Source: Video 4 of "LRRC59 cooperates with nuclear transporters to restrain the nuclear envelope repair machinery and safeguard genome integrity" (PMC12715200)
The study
The authors look for proteins that take part in the response when the nuclear envelope (NE) of a living cell ruptures, and test what one of them, LRRC59, a transmembrane protein of the endoplasmic reticulum (ER) and inner nuclear membrane, does in it.

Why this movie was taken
It compares CHMP7 around an NE rupture with and without LRRC59. CHMP7 is an ESCRT-III protein, known from earlier work to be kept at the ER and out of the nucleus in intact cells. Human RPE1 cells express eGFP-CHMP7 (green, the only channel shown). Left panel: control siRNA (siCon). Right panel: siRNA against LRRC59 (siLRRC59 #1). In the matching figure both groups also received siRNA against lamin B1; the movie labels do not say so. Spinning disk confocal, one image about every 2 min; printed clock from -10 to 30 min, with rupture at 0 min. No separate rupture marker is shown. Scale bar 10 µm.

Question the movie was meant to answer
Does losing LRRC59 change where CHMP7 is, how much, or for how long, around an NE rupture?

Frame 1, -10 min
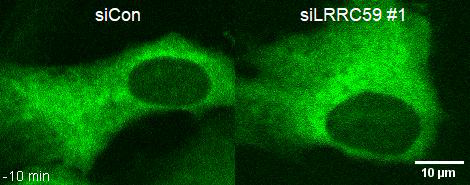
Both cells are keeping CHMP7 apart from the inside of the nuclear envelope, the resting state of a repair system waiting for a breach. eGFP-CHMP7 fills the cytoplasm, while each nucleus stays a dim, smooth-edged oval. It is dense along the depleted nucleus, where ER is usually abundant, but in the control cell it is just as dense in the cell body about 10 µm to one side of the nucleus. This cytoplasmic pool is diffuse and faintly mottled without distinct clusters, consistent with ER-bound protein, although individual tubules are not resolved.

From other work, CHMP7 is an ER protein that carries nuclear export signals, which separates it from its partner LEM2 at the inner nuclear membrane (PMC8324300). A rupture lets the two meet; CHMP7 then assembles and recruits further ESCRT-III proteins that help reseal the membrane. Lamin B1 depletion, used in the matching figure, weakens the lamina and makes such ruptures more likely (PMC7529418).

The experiment asks whether LRRC59, itself in the ER and inner nuclear membrane, affects where CHMP7 gathers, how much accumulates and how long it stays. Ten minutes before rupture, neither envelope carries a CHMP7 focus, and exclusion looks similar in both cells. Losing LRRC59 therefore has not visibly released CHMP7 into this nucleus, so a later difference would more likely reflect the response to rupture, though this is one cell per condition.

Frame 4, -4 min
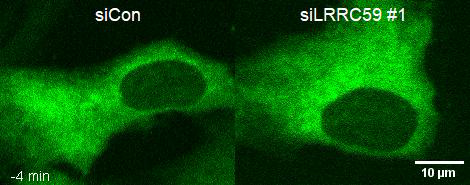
Both nuclear envelopes still act as working barriers four minutes before rupture. eGFP-CHMP7 stays dense in the surrounding cytoplasm and low inside each nucleus, with no rise in nuclear signal and no lasting focus on either rim. The ER pool is therefore still waiting, and CHMP7 shows no sign of gathering in advance at a future rupture site, at least in this optical plane.

The control cell is moving and reshaping a little: its nucleus shifts by a micron or two and tilts, the cytoplasm above it flattens, and its lower edge becomes slightly concave. Cytoskeletal pulling or squeezing probably causes this. Such forces can rupture a nucleus with a weakened lamina, but nothing here shows that this deformation leads to the coming break. The LRRC59-depleted nucleus shifts slightly and keeps its smooth oval outline. The steady exclusion in both cells gives a stable baseline for judging CHMP7 after rupture.

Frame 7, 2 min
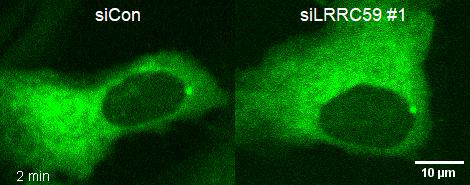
Both cells have started the repair response: CHMP7 has gathered into a single focus at one pole of each nucleus. Neither rim carries a focus at -2 min and both do at 0 min, so CHMP7 assembles within one two-minute interval. The rupture probably let ER-bound CHMP7 reach LEM2 at the exposed inner nuclear membrane and polymerise there, though neither LEM2 nor the hole is visible. CHMP7 concentrates locally without flooding the nucleoplasm: the diffuse signal in the depleted nucleus steps up by about a tenth at 0 min and partly falls back by 2 min, which could be a brief small leak or a focus shift, and the control nucleus shows no such step.

The two responses differ in course. The control focus is large and bright at 0 min and already smaller by 2 min, which could mean early disassembly or drift out of focus, because this nucleus is tilting and has sped up to about 2 µm per two-minute interval. The LRRC59-depleted focus begins smaller, already well above the rim and drawn out along it, then gains about 40% in contrast and becomes a compact spot. LRRC59 is thus not strictly required for CHMP7 to find the rupture here; whether its loss changes the amount or duration remains open, and both foci reach the top of the display range, so their peaks cannot be compared.

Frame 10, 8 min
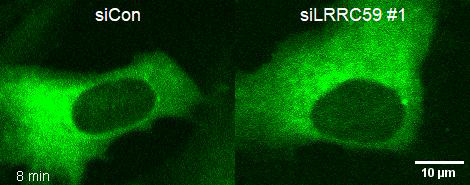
The control cell is taking its CHMP7 assembly apart, while the LRRC59-depleted cell still holds one. The control focus shrinks stepwise from 2 to 6 min and by 8 min is only a faint trace on the rim. In other systems, the ATPase VPS4 strips ESCRT-III filaments as membranes reseal, so the control hole may be closing, though this movie has no marker of sealing. Drift out of focus now looks less likely as the sole cause, because the fading is progressive and the rim stays sharp, but it is not excluded.

The depleted cell's focus stays compact and bright through 6 min and is only slightly smaller at 8 min. Losing LRRC59 may therefore prolong CHMP7's stay, through slower disassembly or a hole that stays open longer.

The control nucleus also travels about 6 µm, away from its ruptured pole and toward the dense ER. The brightening there probably reflects crowded or thicker cytoplasm, not new CHMP7. Both nuclei still exclude CHMP7.

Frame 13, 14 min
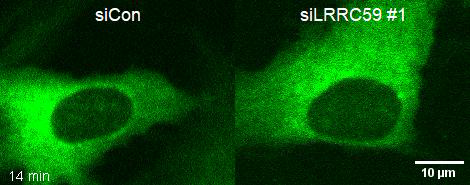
The control cell has finished its visible CHMP7 response, while the LRRC59-depleted cell still holds most of its own. The faint trace on the control rim is hard to make out by 10 min and gone by 12 to 14 min, leaving the formerly ruptured pole as smooth as before the break. The depleted envelope keeps a compact focus at the same place throughout, and at 14 min its contrast is still about 70% of its peak. Its CHMP7 is probably starting to be disassembled, but far more slowly than in the control, whose focus had lost half its contrast by about 6 min. Slower ESCRT-III turnover, delayed sealing or a different-sized hole could each explain the lag, and one cell per condition cannot separate them.

Both nuclei still exclude CHMP7, but that does not prove sealing, since export could keep it out.

The control nucleus moves roughly another 4 to 5 µm into the dense ER region, probably carried by cytoskeletal forces. The CHMP7-rich cytoplasm stays packed against its leading pole without forming a new focus.

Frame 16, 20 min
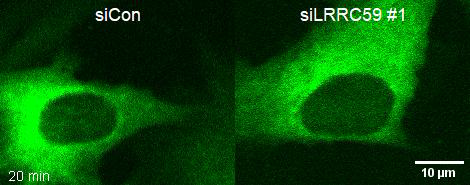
The LRRC59-depleted cell is now clearing CHMP7 from its envelope, about ten minutes after the control finished, but it is not done. Its focus is still a compact, distinct spot at 16 and 18 min, with 60 to 75% of its peak contrast, and at 20 min it has dropped to a faint spot that barely rises above the bright cytoplasm beside it. CHMP7 can therefore be removed without normal LRRC59 levels, but it stays at least twice as long here. That fits LRRC59 helping repair finish promptly, so that a slower-closing hole keeps holding CHMP7, although slower filament disassembly would look the same. A small shift of this nucleus could also dim the spot by moving it out of focus.

The control envelope gathers no new CHMP7, so its response has stayed off. Its nucleus moves another 2 to 3 µm into the dense ER and rounds slightly while the cytoplasm behind it narrows into a tail, probably as the cell contracts or migrates. This continued movement causes no visible second CHMP7 response, and both nuclei still exclude the protein.

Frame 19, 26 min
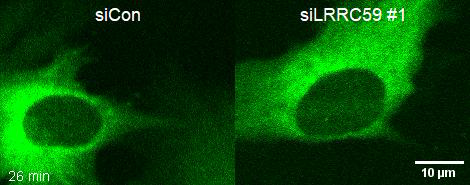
The LRRC59-depleted cell finishes its CHMP7 response only now, and both cells are then back in their resting arrangement, with CHMP7 in the cytoplasm and no assembly on either envelope. A small spot can still be picked out at 22 min at the original rupture site, carried round with the rim as the nucleus turns; by 24 and 26 min that site is no brighter than the rest of the rim. The nucleus shifts by 1 to 2 µm and tilts over these frames, so a remnant out of focus is not excluded, but the slow fading since 16 min makes real disassembly the better reading. Losing LRRC59 thus appears to have prolonged this CHMP7 response without making it permanent.

The control nucleus moves about another 3 µm into the dense ER region while the cytoplasm behind it thins into a narrower tail, probably through continued actomyosin contraction or migration. The depleted cell's free edge also becomes more ragged and draws in slightly. Neither envelope gathers CHMP7 again during this remodelling, so there is no sign of a second rupture in this plane. Both nuclei remain dim, which fits intact or resealed envelopes but does not prove sealing.

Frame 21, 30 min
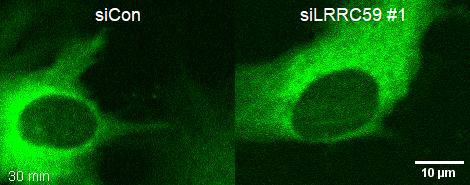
Both cells stay at rest to the end of the movie, with CHMP7 in the cytoplasm and no rim focus at 28 or 30 min. The depleted envelope has now been clear for about 6 minutes, since 24 min, which supports delayed but real removal. In this pair, losing LRRC59 leaves CHMP7's recruitment intact but extends its stay from roughly 10 to a little over 20 minutes. Slower sealing, slower ESCRT-III disassembly or a different initial hole could still explain that.

The control cell keeps remodelling: its upper protrusion lengthens and its trailing tail thins, while its nucleus slows to about 1 µm of movement, so migration or contraction probably continues.

At 30 min a small patch stands out inside the control nucleus, within a haze that has lain over the end pressed against the dense ER in the preceding frames as well; this is probably cytoplasm above or below the nucleus or a shallow envelope fold. Faint streaks run along one side of the depleted nucleus at both 28 and 30 min and may be similar folds carrying ER-bound CHMP7. Neither resembles the earlier compact rim foci, so they do not amount to a new response.

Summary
In a resting cell CHMP7 is kept apart from the inner nuclear membrane. From other work, it sits on the ER and is exported from the nucleus (PMC8324300), so it meets its partner LEM2 only when the envelope breaks; it then assembles and recruits other ESCRT-III proteins that help reseal the hole. From -10 to -2 min both cells keep CHMP7 in the cytoplasm, with dim nuclei and clean rims. At 0 min each cell gathers it into one focus at a nuclear pole. The control focus is brightest at 0 min, loses half its contrast by about 6 min, is a trace at 8 min and is gone by about 12 min. The LRRC59-depleted focus starts smaller, peaks at 2 to 4 min, is still distinct at 18 min, is faint at 20 and 22 min and is gone at 24 min. Both rims then stay clear to 30 min, and both nuclei largely exclude CHMP7 throughout. The control nucleus keeps travelling into dense ER while its trailing cytoplasm thins. Membrane sealing itself is never visible.

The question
Partly answered. Losing LRRC59 does not change where CHMP7 goes here: both cells form one compact focus on the rim (0 and 2 min). Duration differs: the control rim is clear by 12 to 14 min, while the depleted rim still has a distinct spot at 14 to 18 min, a faint one at 22 min and none at 24 min, at least twice as long. The amount is unclear, because the control focus is larger at 0 min, the two are similar at 2 min, and both reach the top of the display range. Slower sealing, slower ESCRT-III disassembly, a larger hole or focus drift could explain the lag. The study's companion movies, of other cells, point the same way for duration: CHMP4B and LEMD2 foci also outlast the control's in LRRC59-depleted cells. In the CHMP4B movie, however, the depleted nucleus regains most of its import reporter within about 4 min, so a focus lasting 20 min need not mean a hole open that long. One cell per condition, without a sealing marker, cannot show that LRRC59 loss is the cause.

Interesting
Both ruptures occur at the pole facing away from the densest ER. The control nucleus was already moving away from that side and speeding up before it broke, from about 0.5 to 2 µm per two-minute interval, and covered about 19 µm more by 30 min; the depleted nucleus was nearly still at rupture and moved about 7 µm, mostly later. Pulling may strain the trailing pole in the control, but cannot easily explain both. In cancer cells, B-type lamin is diluted at highly curved nuclear poles, where ruptures concentrate (PMC8928808). Low confidence with two cells; map rupture sites in many cells with labelled lamins, with and without myosin or LINC-complex inhibition.

CHMP7 peaks by the first rupture frame in the control but builds up until 2 min in the depleted cell. LRRC59 might speed early assembly, or the ruptures may fall differently within the two-minute interval. Low confidence; image every few seconds with a nuclear-leakage reporter.

CHMP7 never visibly floods either nucleus despite rupture. The depleted nucleus brightens by only about a tenth at 0 min and partly falls back within minutes, which could be a small leak or a focus shift; the control shows no step. ER tethering, a small hole or export could limit entry. The lack of flooding is fairly secure in this plane, the cause is not; compare export-blocked cells and ER-binding mutants, using a diffusible reporter to measure leakage.

